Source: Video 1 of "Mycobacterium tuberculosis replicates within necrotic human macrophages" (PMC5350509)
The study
The authors infect primary human macrophages, grown from blood monocytes with GM-CSF or M-CSF and either resting or activated with IFN-γ, with M. tuberculosis. They follow bacterial growth and the integrity of the macrophage plasma membrane over days.

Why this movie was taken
It follows a mutant strain, M. tuberculosis H37Rv ΔRD1, which lacks the ESX-1 type VII secretion system, for comparison with wild type. The cells are resting GM-CSF macrophages (no IFN-γ), infected at an MOI of 1 for 2 h. Green is EGFP made by the bacteria; red is propidium iodide in the medium, which stains the nucleus of cells whose plasma membrane has become permeable; grey is the transmitted-light image. Single panel, one confocal plane. The printed clock runs from 24 to 168 h, apparently time after infection, which works out at about 20 min per distinct frame. Scale bar 25 µm.

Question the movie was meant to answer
Over days of infection, does the amount of ΔRD1 bacteria in the macrophages change, and do the macrophages keep or lose membrane integrity?

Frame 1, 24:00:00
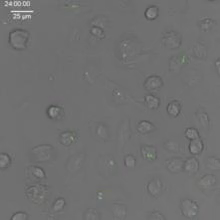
Resting human macrophages, matured from blood monocytes with GM-CSF, are holding a light burden of ΔRD1 *M. tuberculosis* one day after infection. Macrophages engulf the bacilli into phagosomes, which normally acidify and fuse with lysosomes; from other work, *M. tuberculosis* stalls that maturation and can replicate inside. Wild-type bacteria also use ESX-1 to damage the phagosomal membrane and reach the cytosol, an activity tied to host cell death. Without ESX-1, the mutant should stay largely confined to the phagosome, so the film asks whether it can still multiply there, and whether its host's plasma membrane holds.

At 24 h, EGFP marks only a handful of sites, each a small spot or short cluster consistent with one or a few bacilli. One lies within a macrophage with a visible outline, as the close-up shows, and most neighbours carry no detectable bacteria, as expected at an MOI of 1. No nucleus is clearly stained by propidium iodide, so the macrophages, infected or not, appear to have intact plasma membranes. Some are compact and rounded, others spread thinly; with propidium iodide excluded, rounding here probably reflects differences in adhesion rather than death. A single confocal plane may miss bacilli above or below it.

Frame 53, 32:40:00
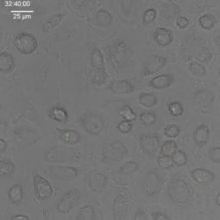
The macrophages stay alive and motile through these nearly nine hours: they crawl, change shape and meet neighbours, and a group of three now touches where a pair had been. Such remodelling needs working actin and ATP. No nucleus takes up strong, lasting propidium iodide, so plasma membranes appear to be holding. The faint, diffuse tint in a few cells is not nuclear staining and may be autofluorescence.

Growth of ΔRD1 bacteria cannot be judged here. EGFP spots come and go, and from 31:20 they all but vanish across the whole field within one 20-minute interval, while the thin margins of spread macrophages sharpen. By 32:40 only weak signal remains, clearest in one macrophage left of centre. Killing, or dimming of EGFP by acid in the phagosome, would not strike every host at once, so the plane has probably moved toward the substrate and away from most bacilli. The rounded macrophage just above that cell showed no clear EGFP at 24 h but did later, so cells without signal cannot be assumed uninfected.

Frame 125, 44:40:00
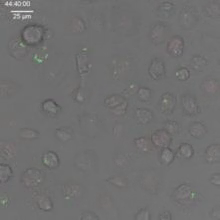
ΔRD1 bacteria now show up in many more macrophages, as EGFP clusters in several cells and a scattered group beside the large rounded cell at upper left. Nearly all of this appears in one 20-minute interval, between 43:00 and 43:20. Growth cannot explain it: *M. tuberculosis* typically takes about a day to double, and ΔRD1 took a median of 42 h in other human macrophages (PMC13522540). The spread cell margins fade at the same moment and the diffuse red signal rises across the field too, so the focal plane probably shifted up into the cell bodies, or the imaging settings changed, revealing bacilli that were already there. One macrophage on the right does keep EGFP from about 38:40 to 42:40, and its patch becomes clearer, which slow replication or focus could explain.

The macrophages keep crawling and reshaping, and some draw out thin tethers between cells. A few show a weak, diffuse red-channel signal, strongest in one at upper right that was already tinted at 41:00, but it lacks the bright, compact nuclear pattern of propidium iodide. Because most of the red arrived with the shift at 43:20, it does not report membranes failing. Widespread membrane failure is not evident, even in cells with visible bacteria.

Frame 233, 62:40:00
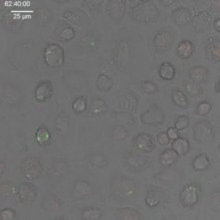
The macrophages appear to be carrying ΔRD1 bacilli for many hours without losing membrane integrity. A rounded macrophage at lower left, infected at 44:40, can be followed throughout this interval. Its EGFP dims at 52:00 to 52:40, 54:40 and 61:20 but returns each time, so its host keeps the bacteria while they move through the plane. Its patch is bright at 62:40, though no steady rise leads up to that. Eighteen hours is less than one typical doubling, so little growth is expected.

Fewer bright clusters remain, but this need not mean killing. The scattered group at upper left reaches the left edge by 50:40; a similar group is back inside the field from 54:00 to 56:40, then fades in place, probably as a thinly spread, crawling macrophage carries it about and out of focus. In the large rounded macrophage nearby, EGFP is clear at 53:40 and 56:40, absent at 59:40 and faint again at 62:40, which supports bacilli moving through the focal plane.

The upper-right macrophage with diffuse red signal persists without developing a bright, compact nucleus. Right of centre, a macrophage in a small cluster rounds up tightly from about 48:00 and relaxes by 51:20, so rounding need not mean death here. Autofluorescence fits the red cell better than membrane rupture, though a slight propidium iodide leak cannot be excluded.

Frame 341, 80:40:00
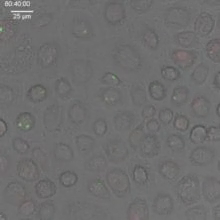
ΔRD1 bacilli remain inside living macrophages, and neither clear outgrowth nor widespread membrane rupture is visible. The heavily infected macrophage at lower left moves toward the field edge. Its EGFP nearly vanishes at 66:40 and is weak or absent from 68:00 to 70:40, then is strong again by 72:00; it now forms several clusters. Bacilli cannot die and regrow that fast, so they or their phagosomes probably shifted through the focal plane. A brighter patch at one moment, as at 62:40, is therefore weak evidence for replication, though the separate clusters could include slow growth. Two neighbouring macrophages right of centre show EGFP from about 65:00, both lose it at 76:00 to 76:40, and both show it again by 78:00 and 80:00, again with no steady gain.

Bacteria also arrive with their hosts. A macrophage carrying a compact, bright EGFP spot crawls in at the bottom edge from about 71:20 and is well inside the field by 80:40, so more infected cells in view does not by itself mean bacterial growth.

The upper-right macrophage with diffuse red signal changes from round to elongated, suggesting it is alive. EGFP at its edge at 65:40 and 77:40 suggests it is infected. Its red patch is now smoother but still broad and dim, so autofluorescence remains likelier than propidium iodide entry, without being proven.

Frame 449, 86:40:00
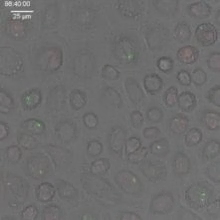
ΔRD1 bacilli persist in living macrophages through the printed time of 98:40, without a clear gain in any host followed. Two infected macrophages on the left can be tracked throughout. The upper one's EGFP fades between 84:40 and 87:20, returns by 88:00 as a multi-spot cluster, and then holds about the same strength to 98:40; the lower one's varies without a steady gain. At the 42 h median doubling reported for ΔRD1 in other human macrophages (PMC13522540), eighteen hours would add too little to see through this flicker. The densest EGFP seen so far sits at the bottom edge from 82:20 to 95:40, and is gone by 96:00. Its host crawled in already heavily loaded and probably shifted out again, so this shows a large burden somewhere, not growth here.

The upper-right macrophage with diffuse red signal clearly holds bacilli from 83:40 to 92:40, and it rounds up by 95:40. Its red stays broad and dim, and a second macrophage at upper left now looks similar. After so many hours without a bright nucleus, autofluorescence is still the better reading, so neither shows clear membrane rupture.

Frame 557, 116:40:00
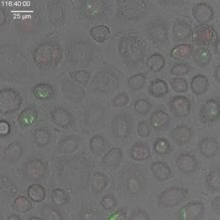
ΔRD1 bacilli may be multiplying slowly inside macrophages that remain alive, but only one of the two followed hosts supports it. The two infected macrophages on the left stay traceable and keep changing shape. The upper one's EGFP rises and dips with no net gain over 98:40. The lower one builds from one or two spots to a multi-spot cluster and is several-fold brighter from about 109:00 to 116:40. That is faster than a day-long doubling, so some of its bacilli must have come into focus, with slow phagosomal growth as a possible addition.

Two heavily loaded hosts come in from outside. One enters at the lower-right corner by about 101:00 with dense EGFP. Another shows at the bottom edge at 110:20 to 110:40, is lost, and is back from 112:40 with heavy, elongated masses that may be bundled bacilli. Their histories are unseen, so their loads do not show growth here.

The upper-right macrophage with diffuse red signal shows EGFP from 100:40 to 106:40 and again from 115:20, and keeps reshaping, favouring autofluorescence. The cell below it holds EGFP from 102:00 to 107:20, and the one to its right only briefly at 116:40, too fast for replication. The dark-rimmed macrophage above them carries a compact central red patch throughout this interval, which becomes stronger and patchier late on; limited propidium iodide entry is possible, but there is no sharp, intense nucleus. Widespread membrane rupture is still not evident.

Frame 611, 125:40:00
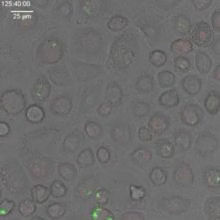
ΔRD1 bacteria can fill a macrophage heavily without breaching its plasma membrane. The loaded macrophage at the bottom edge moves further into view, and by 122:40 dense EGFP clusters ring its interior. It shows only faint, diffuse red, with no sharp propidium iodide-stained nucleus. Its burden probably reflects slow phagosomal growth, but its early history is unseen.

The lower of the two left-hand hosts rounds up with its bacteria inside. It crawls up beside the upper host, shows bright EGFP from 121:40 to 122:20, and then within an hour becomes a tight sphere whose EGFP fades. Such rapid loss fits bacilli being lifted out of the focal plane as the cell detaches, not killing. It takes up no visible propidium iodide, so this is rounding with an intact membrane. The upper host's EGFP almost vanishes around 118:00 to 119:00, is strong at 120:40 to 122:20, and is sparse by 125:40, so neither host gives a reliable growth measure.

The dark-rimmed macrophage at upper right keeps reshaping with a compact central red patch that does not steadily brighten, so limited propidium iodide entry remains possible but progressive rupture is not shown. Lower right of centre, a small cell without visible EGFP becomes angular, then contracts and turns bright by 125:40; it may be retracting or beginning to die, but excludes propidium iodide.

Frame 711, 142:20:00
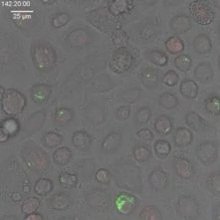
ΔRD1 bacilli persist in living macrophages, and the most heavily loaded host still holds its membrane. The bottom-edge macrophage moves fully into view by 142:20, where its bacilli form a dense, connected EGFP mass curving around the cell interior. Without a sharp propidium iodide-stained nucleus, this fits a large phagosomal load that has not ruptured its host; the crowding suggests replication, although compaction as the cell rounds could add to it.

Two rounded cells show that rounding here is not rupture. The left-hand host that had rounded up shows EGFP again at 128:00, so it still carries bacilli; it stays spherical, becomes brighter and blurred from 136:40 as it probably lifts off the substrate, and takes up no visible propidium iodide. The small bright cell at lower right, which looked as if it might be dying, instead pushes out lobes, rounds again and crawls repeatedly before leaving at the bottom edge around 139:00.

The upper-left host regains a strong, elongated EGFP patch by 139:20, which supports focal loss and not killing. A macrophage just below and to its right also shows a brighter patch by then, too abruptly to credit division alone.

The upper-right macrophage with diffuse red signal rounds up, and from about 137:00 to 138:00 its red brightens by roughly a third and fills the cell more evenly. Slow propidium iodide entry is now harder to dismiss, but no nucleus stands out.

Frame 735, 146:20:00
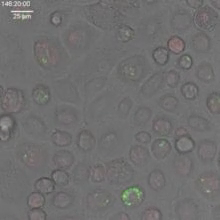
ΔRD1 bacilli are being rearranged inside their hosts rather than measurably multiplying, since four hours is far less than a doubling. In the most heavily loaded macrophage, the connected EGFP mass becomes a ring of separate clumps around a central area free of bacilli, probably the nucleus. The host still shifts and reshapes, and no sharp propidium iodide-stained nucleus appears, so its membrane seems intact. Phagosome transport or cell rotation could spread the clumps, and a changed optical section could add to the effect.

The macrophage below the upper-left host keeps a bright EGFP patch through 145:00 but loses it by 145:40, just as the upper host's compact patch breaks into dimmer spots. A focal shift fits this better than killing. The large granular macrophage above centre spreads out while carrying EGFP spots, a sign of life.

The upper-right macrophage's diffuse red does not steadily brighten, giving no support for progressive propidium iodide entry. Right of centre, another macrophage turns bright and tightly rounded by 145:40, perhaps detaching, without clear nuclear staining.

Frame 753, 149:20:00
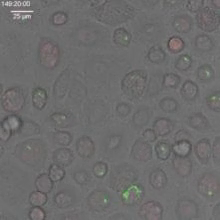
The heavily infected macrophage at the bottom edge keeps reshaping around its ΔRD1 load. Its ring of EGFP clumps thickens on one side by 148:00, then opens into connected strands as a flat, granular neighbour comes against its upper side. Moving phagosomes and cell rotation could both produce this; the contact doesn't show bacterial transfer. It still lacks a sharp propidium iodide-stained nucleus.

The macrophage left of centre that had just lost its EGFP patch shows it again at 146:40 and keeps some signal. The host above it gathers its spots into a bright patch and then, at 148:40, shows bacilli around much of its interior, while the large upper-left macrophage with broad red signal loses its spot, shows it at 149:00 and loses it again. These opposite changes probably reflect bacilli crossing the focal plane. The granular macrophage above centre elongates around bright bacilli, then rounds by 149:20 as their signal disperses, so it remains active.

The upper-right macrophage with diffuse red signal now looks less certain to be alive. It stays round and nearly fixed while its neighbours move, and the red filling its body is brighter than it was before 146:00. Propidium iodide entry is therefore a real possibility, although no compact nucleus stands out and no bacilli are visible in it now. Two small rounded macrophages in contact near the lower-left edge also carry even, weaker red.

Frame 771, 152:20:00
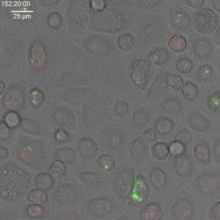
The most heavily infected macrophage is still deforming and repositioning its ΔRD1 load, so it looks alive. Its bacilli close into a ring around an EGFP-free centre, probably the nucleus, at 150:20. The ring then breaks into clumps, and by 152:20 the cell is narrower, with most EGFP on the side facing its granular neighbour. Cytoskeletal pulling on phagosomes or cell rotation would explain this; three hours is too short for measurable growth. The centre shows at most a faint red tint, not a sharp propidium iodide-stained nucleus.

The small macrophage above it loses EGFP by 151:20 and regains a bright spot by 152:00, again fitting movement through focus. A large macrophage full of round vacuoles spreads in at lower left, without visible EGFP or propidium iodide.

The bright cell at the left alternates between tight rounding and an irregular shape, so if it is one cell, its earlier rounding was not terminal. The upper-right macrophage stays diffusely red without brightening, so leakage remains unresolved.

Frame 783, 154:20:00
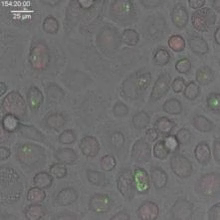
The most heavily infected macrophage keeps actively remodelling around its ΔRD1 load, so death still looks unlikely. It draws in its narrow shape, rounds by 153:00 with bacilli almost encircling an EGFP-free centre, then lengthens again. The dense spot of 152:20 spreads into a more even curved band, probably as phagosomes move or the cell turns; two hours cannot show growth. The faint red at its centre neither sharpens nor brightens, giving no evidence of progressive propidium iodide entry.

The small macrophage above and to its left loses EGFP by 153:20, regains it at 154:00 and loses it again twenty minutes later, as expected of bacilli crossing the focal plane. A macrophage below shows clearer EGFP from 152:40, too suddenly for division.

The bright cell at the left spreads and rounds again, while a rounded cell at the top edge briefly spreads, so rounding here is often reversible. The upper-right macrophage stays round and diffusely red, with leakage unresolved.

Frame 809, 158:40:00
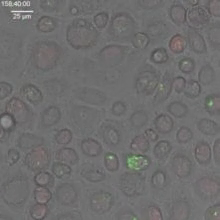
The most heavily infected macrophage is still motile after more than six days with ΔRD1, which argues for a working cytoskeleton and against membrane rupture. From 156:40 it draws away from its granular neighbour and swings from upright to crosswise by 158:00, as its EGFP ring packs into a dense mass on one side. The EGFP-free centre, probably the nucleus, ends up off to the other side and is only faintly red. Cell rotation and phagosome crowding explain this better than growth, since four hours is too short.

The small macrophage to its left regains EGFP by 155:00 and keeps it, while in the large upper-left macrophage with broad red signal the EGFP spots disappear, return at 158:00 and disappear again, as expected of bacilli crossing the focal plane.

The bright rounded cell right of centre proves to be alive. From 154:40 to 155:40 it pushes out irregular projections and moves off the neighbour it had been touching, rounds again, and has gone by 158:00; a ruffled bright cell near the right edge at 157:40 is probably the same one leaving the field. It never shows a propidium iodide-stained nucleus.

The upper-right macrophage stays in place, but its red becomes patchier as the cell turns slightly oval; leakage remains unresolved.

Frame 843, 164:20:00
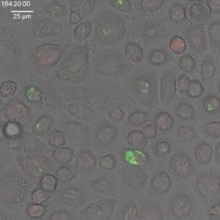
The ΔRD1-infected macrophages remain mobile nearly seven days into infection, and diffuse red signal clearly does not always mean a dying host. The upper-left macrophage with broad red signal contracts, elongates obliquely by 163:20 and fills out again, showing EGFP spots from 160:40 to 163:20. Another at lower left spreads around its bacilli. Such active reshaping without a sharp propidium iodide-stained nucleus favours autofluorescence in these two. The upper-right macrophage changes shape much less and its red fluctuates, peaking around 162:00 to 163:00, so leakage there stays unresolved.

The most heavily infected macrophage rearranges its EGFP mass into a crescent, then strands, then a dense side cluster, probably as phagosomes move or the cell turns. Its EGFP-free region stays only faintly red.

A macrophage in the lower centre keeps bright EGFP until 163:40, has little at 164:00 and none by 164:20, while two left-hand hosts brighten. Bacilli crossing the focal plane explain these opposite changes better than killing or division.

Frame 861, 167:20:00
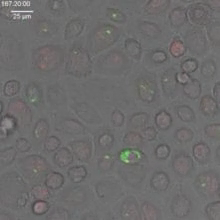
Nearly seven days in, ΔRD1 bacilli persist in several macrophages, and one host carries a very large load without clear membrane rupture. Its EGFP mass opens from a dense side cluster into a ring by 166:00, and again by 167:20, probably as phagosomes move or the cell turns around its nucleus. The area its bacilli occupy in the plane is about what it was at 142 h, so replication there has not been visible over a day, although a crowded cell seen in one plane could hide it. The EGFP-free centre has a dull red tint, easier to see inside the ring but still far from a bright propidium iodide-stained nucleus, so slight leakage can't be excluded.

The upper-right macrophage becomes oblique, then angular, rounds again by 166:40 and narrows by 167:20. This reshaping favours a living cell, though leakage isn't excluded.

A right-hand host loses EGFP after 166:20 while an upper-centre host gains bright spots, consistent with bacilli crossing the focal plane. More sites are visible than at 24 h, but most of that difference appeared all at once at 43:20, so it says little about growth. Widespread macrophage membrane failure never appears.

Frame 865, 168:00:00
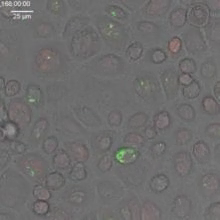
The macrophages end the week still motile, and ΔRD1 bacilli persist inside them without widespread membrane rupture. The most heavily infected host edges toward its small left-hand neighbour while its EGFP clumps mass on one side, then spread around a smaller bacteria-free centre. The red tint there becomes less distinct instead of building up, which weakens the case for slight propidium iodide leakage.

The lower-left host's EGFP spot opens into several short streaks, while the small neighbour's spot disappears by 168:00. Forty minutes is too short for growth or clearance, so bacilli are probably moving through the focal plane. The granular macrophage above centre crawls upward and rounds, so it is clearly alive.

The upper-right macrophage contracts into a smaller, evenly red oval. It remains the best candidate for membrane damage, but has no visible EGFP here. Overall, more bacterial sites are visible than at 24 h, but outside the heaviest host they are only about as numerous as they were just after 43:20. Slow phagosomal replication is compatible with this, and so is no net growth at all.

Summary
Resting GM-CSF macrophages hold ΔRD1 *M. tuberculosis*, probably in phagosomes: in THP-1 macrophages this mutant stayed enclosed through day 10 (PMC3271072). This movie cannot show the compartment. At 24 h, EGFP marks a few small clusters and no nucleus stains clearly with propidium iodide. Many more infected cells become visible within one 20-minute interval at 43:00 to 43:20, as cell margins blur and diffuse red signal also rises, so a focal or imaging shift sets the apparent load. After that, EGFP in single hosts keeps vanishing and returning within an hour or so. Hosts carry bacteria for many hours while crawling and reshaping, which requires a working cytoskeleton.

Dense EGFP sits at the bottom edge from 82:20 to 95:40, and a heavily loaded macrophage, perhaps the same one, enters there from about 110:20. It is fully visible at 142:20, and its EGFP rearranges around a bacteria-free centre, probably the nucleus, until 168 h. Most or all of its load was built up out of view. Diffuse red signal becomes commoner, but widespread membrane rupture never appears.

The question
This movie answers it partly. It shows persistence of ΔRD1, not measurable growth. Outside the heaviest host there are about 3 EGFP sites per frame before 31:00, about 8 just after 43:20, 4 to 7 from 54 to 138 h, and 8 to 10 after 150 h, while more macrophages come into view. The rise since 24:00 therefore comes mainly from one imaging step and the arrival of hosts. From 142 to 168 h the in-plane EGFP area of the heaviest host stays level, within about a tenth. Slow growth could hide in this: ΔRD1 had a median doubling time of 42 h in other human macrophages (PMC13522540). No host shows an uninterrupted gain from few bacilli to many.

Membrane integrity is answered better. Most macrophages appear to exclude propidium iodide, and the heaviest host still moves without a sharply stained nucleus (142:20, 154:20, 168:00). In Video 2 of the same paper, by contrast, several nuclei become compact and intensely stained and some stay so for about two days; nothing here looks like that. One small rounded macrophage roughly doubles in red between 135 h and 148 h and may be leaky, with no visible bacteria at 168:00; two rounded cells at lower left carry weaker, even red. Rounding alone is reversible in several cells. I cannot match Video 2's strain and settings to this movie, so ESX-1's contribution cannot be judged here.

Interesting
1. One macrophage carries far more bacilli than its neighbours and survives in view for more than a day. Wild-type *M. tuberculosis* is reported to trigger necrosis above about 25 bacilli per macrophage (PMC3578792), so this host may show what a large load does without ESX-1, though I cannot count its bacilli. It may be unusually permissive, or may have engulfed a clump or a dying infected cell. Tracking single hosts in three dimensions from infection would separate growth from uptake.

2. Diffuse red signal spreads among macrophages, including moving ones and some without visible EGFP. It jumps across the field at 43:20 and then rises about threefold from 60 to 168 h. Accumulating lipofuscin or dye taken up by endocytosis seems likelier than rupture, with moderate confidence; slow leakage remains possible. Uninfected cells imaged with and without propidium iodide, plus spectral imaging and a second membrane-integrity dye, would distinguish these.

3. Macrophages are more crowded by 80:40 than at 24 h. This could reflect migration, settling and spreading of cells, a changed focal plane, or some proliferation. The crowding is fairly clear, but I saw no division. Wide-field tracking with a nuclear label and EdU incorporation would test it, and would show whether dividing hosts share out bacilli.

